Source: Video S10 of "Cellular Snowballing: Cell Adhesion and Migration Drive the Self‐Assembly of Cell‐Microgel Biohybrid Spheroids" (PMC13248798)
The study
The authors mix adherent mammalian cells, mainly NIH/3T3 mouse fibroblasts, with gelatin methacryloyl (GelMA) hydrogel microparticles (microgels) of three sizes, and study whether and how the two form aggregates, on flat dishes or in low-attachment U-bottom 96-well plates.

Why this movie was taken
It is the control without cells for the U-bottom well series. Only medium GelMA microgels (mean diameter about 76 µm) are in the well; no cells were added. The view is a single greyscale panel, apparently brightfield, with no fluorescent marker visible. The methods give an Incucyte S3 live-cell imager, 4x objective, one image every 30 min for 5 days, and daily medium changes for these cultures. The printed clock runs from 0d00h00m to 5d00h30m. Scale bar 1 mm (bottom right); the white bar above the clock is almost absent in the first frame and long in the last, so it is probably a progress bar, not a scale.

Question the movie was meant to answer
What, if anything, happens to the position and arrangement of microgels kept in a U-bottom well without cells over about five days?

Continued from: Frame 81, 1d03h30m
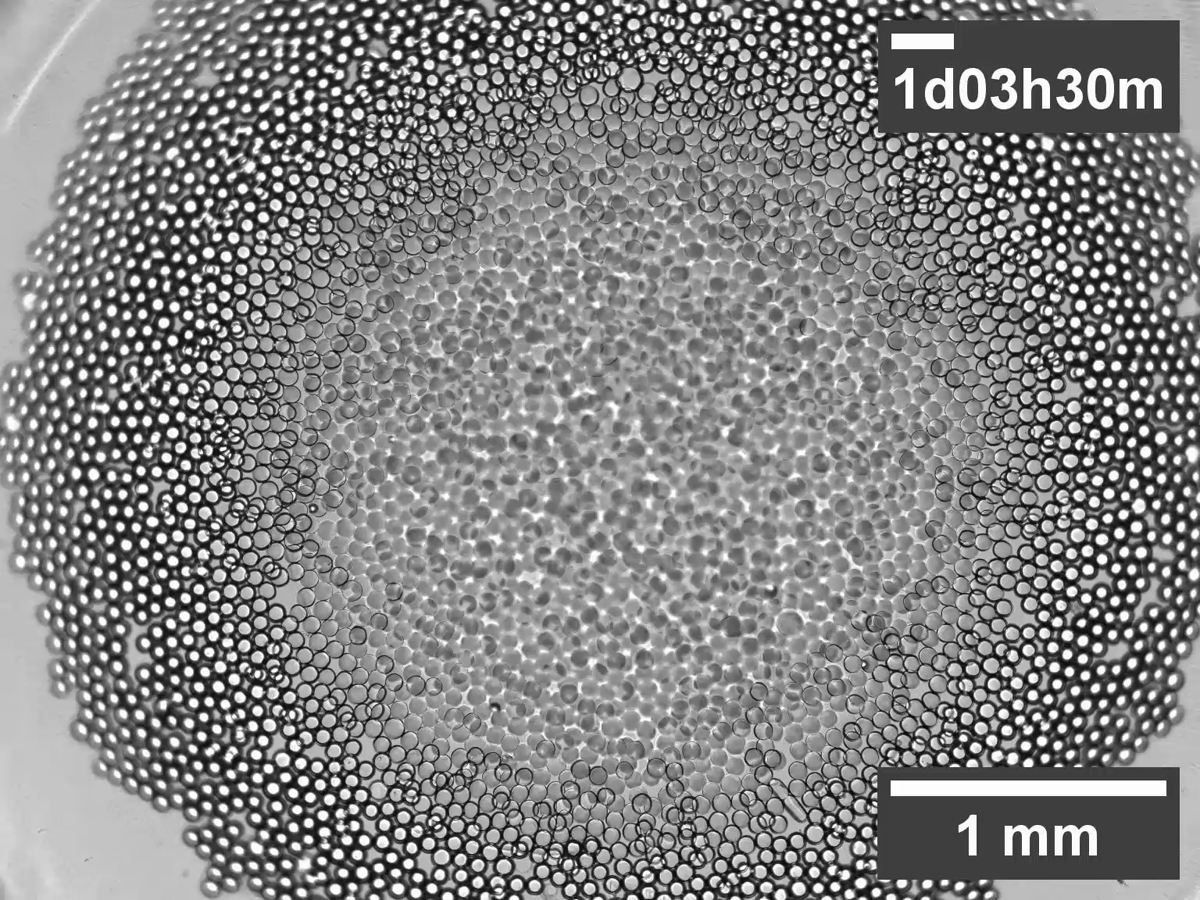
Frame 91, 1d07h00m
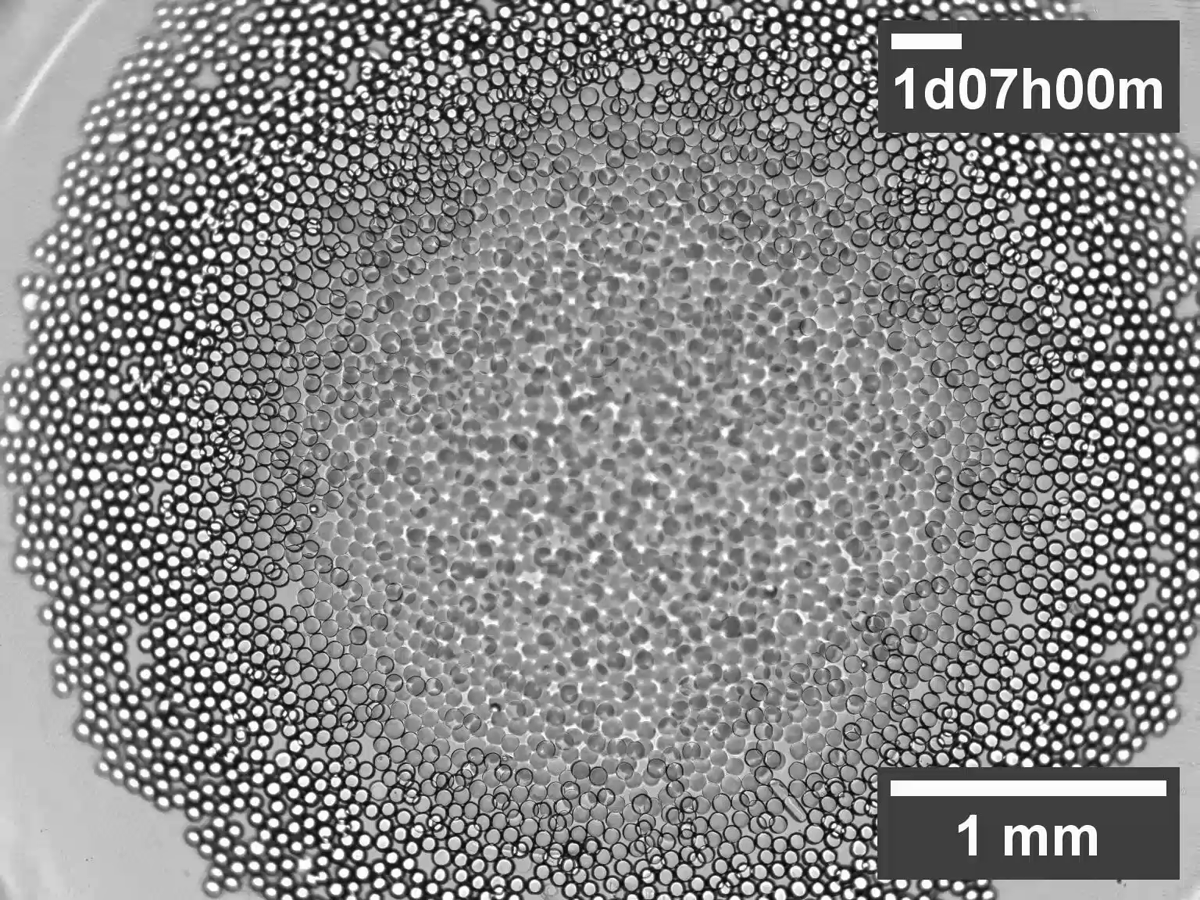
The microgel bed stays jammed for another 3.5 hours, now 31 hours in, with no passive gathering. The outer margin holds its distance from the well wall, the vacancies on both slopes neither close nor move downhill, and overlapping spheres bordering the bottom zone keep the same partners. Even slow creep, with spheres slipping a little at each contact, should by now have begun to close these gaps, so any creep is too small to see here. Gravity has probably reached its limit against friction and contact, and no cells are present to add traction.

The slope microgels again have larger, rounder bright centres by 1d07h00m, after varying between scans, while their outlines and spacing stay the same. This remains best explained by focus or illumination. The gel itself shows no visible swelling, erosion or fusion, consistent with a crosslinked network that no cells are digesting.

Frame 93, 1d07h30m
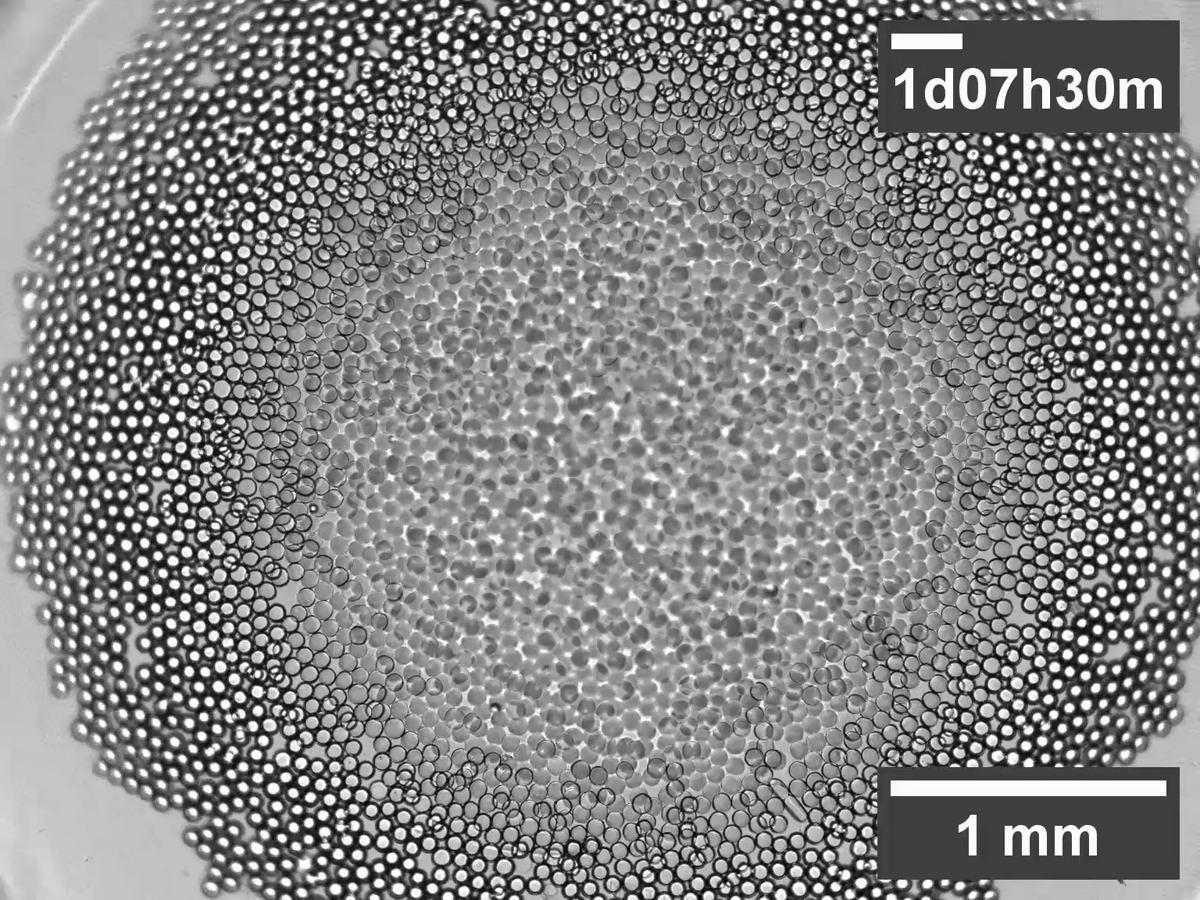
The microgel bed stays jammed for another half hour and does not gather or tighten. On the right slope, the vacancies stay open, overlapping spheres bordering the bottom zone keep the same partners, and the outer margin holds its place. Contact and friction probably still balance gravity, with no cells to add traction between spheres.

The rim microgels return to small, off-centre bright spots, while their spacing is unchanged and the spheres at the bottom look much the same. This repeats the earlier reversals, so it most likely reflects focus or illumination and gives no evidence that the gelatin network is swelling or breaking down.

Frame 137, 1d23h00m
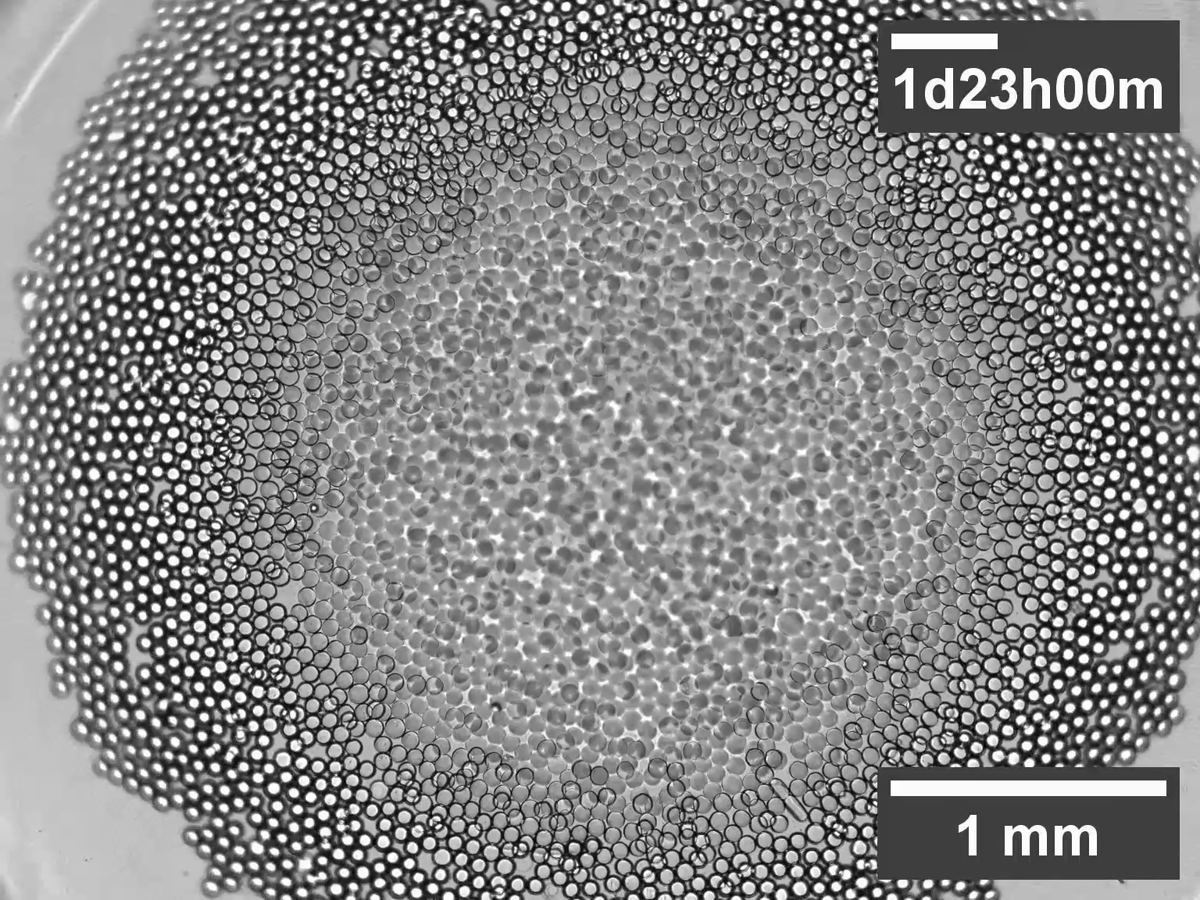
The microgel bed as a whole stays jammed for another 15.5 hours, bringing it to 47 hours, but a few spheres at the upper-right edge of the bottom zone slowly shift. By about 1d18h00m they have moved by a fraction of a diameter, so that one small gap closes and neighbouring spheres sit against each other differently. This is local creep, too small and too confined to gather the bed. A loosely supported spot slowly giving way could explain it, though no driver is visible. Elsewhere the outer margin keeps its distance from the well wall, the slope vacancies stay open, and overlapping spheres keep the same partners.

If the daily medium changes in the methods were applied to this well, at least one has probably happened by now. The packing would then have withstood it through weight, contact and friction alone, although no frame shows an exchange.

The spheres remain round, separate and similar in diameter. Ester links in GelMA can hydrolyse slowly, but any such loss is too small to soften or swell the spheres visibly. Fibroblasts often compact soft matrices substantially within two days, so this bed remains a clear baseline without cell traction.

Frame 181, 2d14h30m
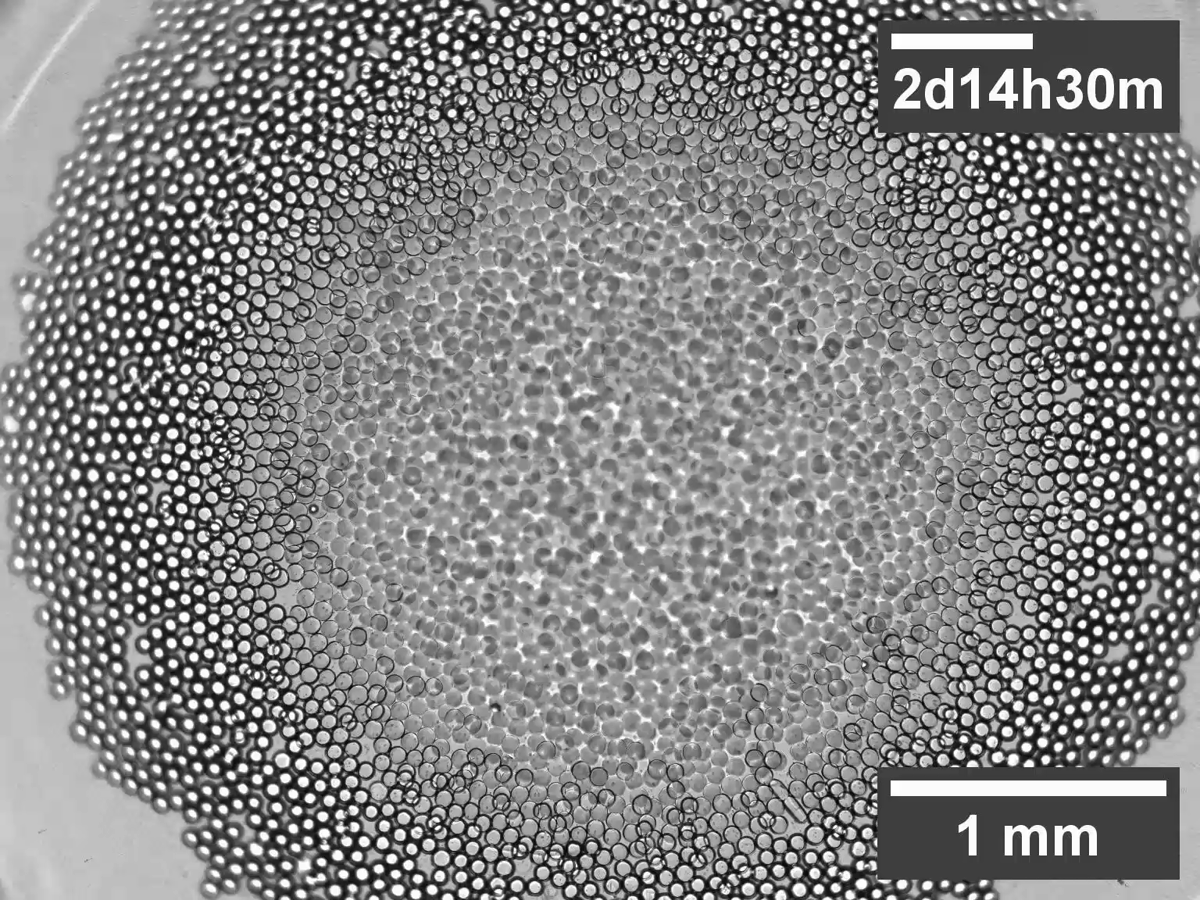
A small patch of spheres at the edge of the bottom zone, toward the upper right slope, begins to rearrange, while the rest of the microgel bed stays jammed through 62.5 hours. At 2d06h00m one sphere there takes on a dark crescent, and by 2d07h30m a compact dark ring about one sphere wide. The ring is gone by 2d08h30m. From 2d10h00m to 2d12h00m the same spot darkens again, and it is still dark at 2d14h30m, with neighbours one or two spheres away hardly moved. A single slip or a settled piece of debris would not appear, fade and return within hours, so something probably pushes or pulls on one or two spheres. A small gas bubble or a stray living contaminant could do so, but neither can be identified.

Fine dark specks also become noticeable on the slope spheres and on the plastic in the vacancies, where almost none were seen on day one. They do not deform or move the spheres. The spheres still look round, separate and similar in size. The outer margin, the vacancies and the overlapping pairs keep their places, so there is no gathering of the kind cell traction would produce.

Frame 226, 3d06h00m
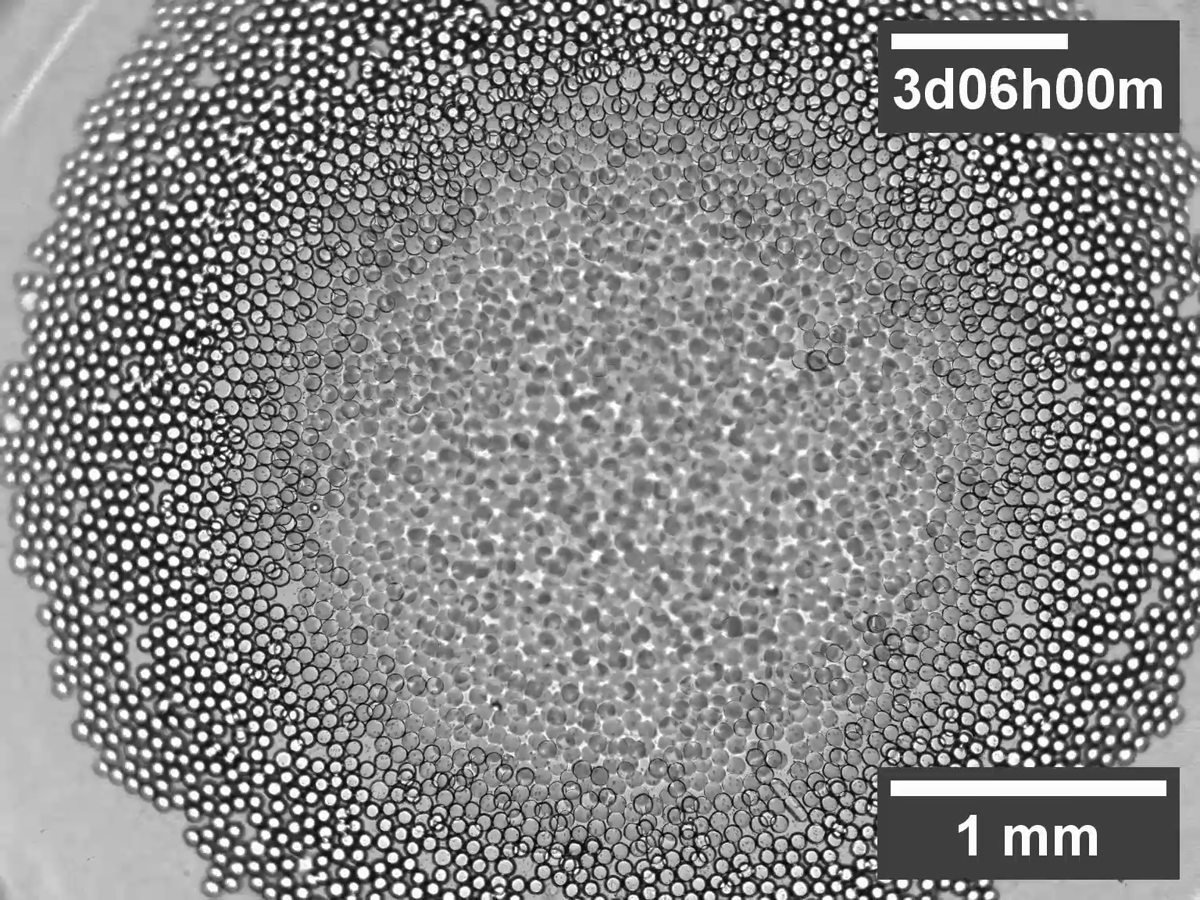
The disturbed patch at the upper-right edge of the bottom zone spreads from one or two spheres to about four or five across, roughly 0.3 mm, while the microgel bed as a whole stays jammed through 78 hours. Its spheres keep changing neighbours and a bright gap opens beside them. By 3d03h30m two of them have sharp, dark outlines, and at 3d06h00m a handful of overlapping, outlined spheres sits where flatter grey ones lay. Spheres higher on the slope look like this, so these few have probably been lifted or pushed onto their neighbours.

Gravity alone should not raise spheres, nor keep them moving for many hours. A small gas bubble, local gel loss or a stray living contaminant could be responsible, but none can be identified here.

The fine dark specks on the slope spheres and in the vacancies increase further. Beyond the patch, the vacancies, outer margin and overlapping pairs keep their places, so there is no bed-wide gathering.

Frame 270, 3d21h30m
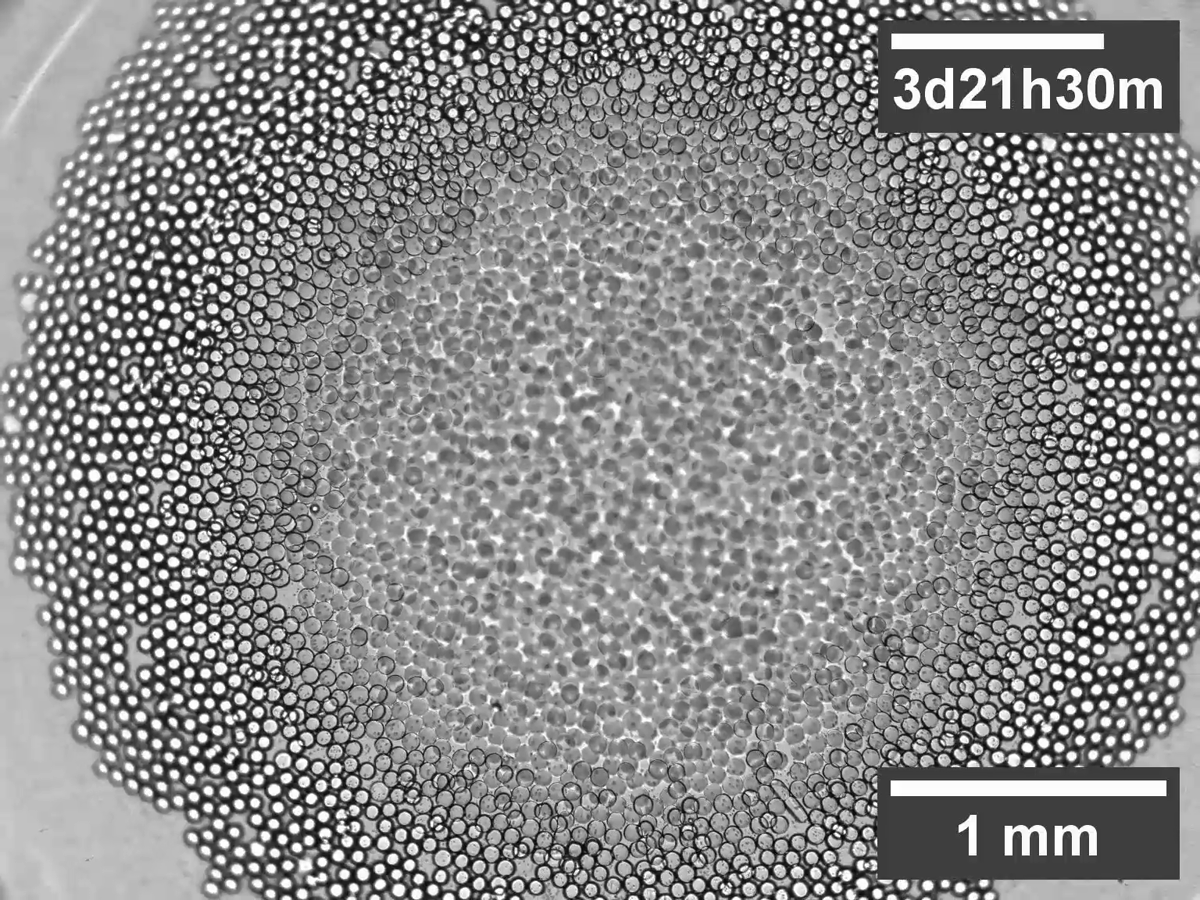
The packed microgels stay jammed through 93.5 hours, but the patch at the upper-right edge of the bottom zone keeps rearranging, more than at any time so far. Most of its overlapping, sharply outlined spheres have flattened again by 3d08h30m, so that bout of apparent lifting was temporary. Dark spots then change place among neighbouring spheres, and by 3d19h00m a darker cluster with outlined spheres sits beside a bright gap. At 3d21h30m the cluster has changed again, with a gap still next to it. Changes that partly reverse and recur need a repeated push or pull, which settling or steady local gel loss would not readily supply. A stray living contaminant or repeated gas release remains possible, though neither is visible. The disturbance stays about five spheres wide.

Fine dark specks are now plain on many slope spheres and on the plastic between them. In the study's other U-bottom wells, including one with cells but no gel, similar specks also build up on bare plastic, so they are probably not just gel fragments; precipitate, deposits on the plate or microbes could produce them.

The outer margin, slope vacancies and overlapping pairs are unchanged, so neither process gathers the bed.

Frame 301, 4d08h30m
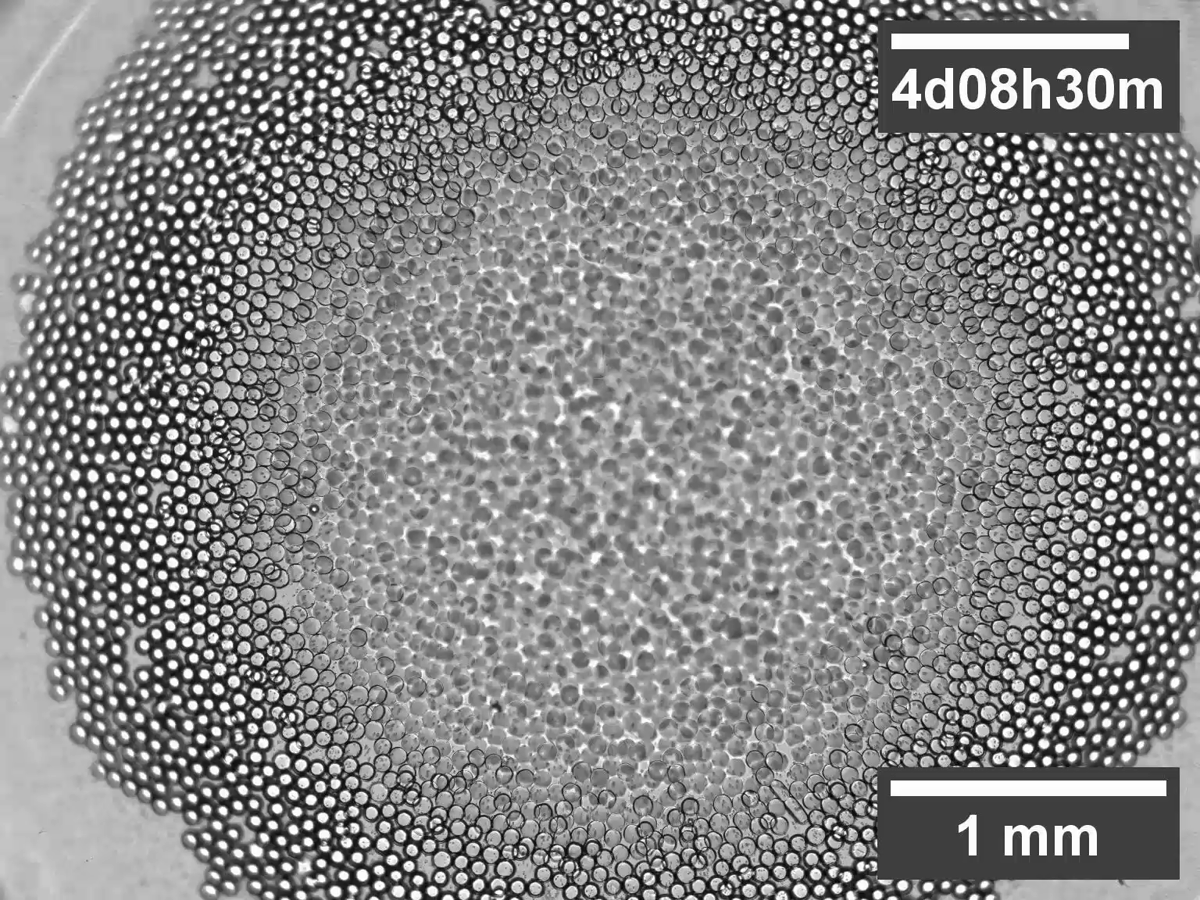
The microgel bed stays jammed through 104.5 hours, and the only rearrangement is still in the small patch at the upper-right edge of the bottom zone. There the sharply outlined dark cluster and its bright gap persist at 3d23h00m, then give way by 4d01h00m to flatter grey spheres. Darker overlaps return around 4d02h30m and deepen to 4d08h30m, although the spheres have hardly changed place since about 4d05h00m. The spheres therefore seem to be nudged in bouts, and the patch does not widen or draw in more of the bed.

Whatever drives this has acted for more than two days. A few stray contaminating cells tugging locally, or intermittent gas release, would fit, but neither can be seen.

Elsewhere, the outer margin, slope vacancies and overlapping pairs keep their places, and the fine specks on and between the slope spheres increase only a little. The smaller bright centres on the slopes at 4d08h30m repeat the earlier optical fluctuation. The gel spheres show no general swelling or loss of outline, so gravity and time have still not compacted the bed.

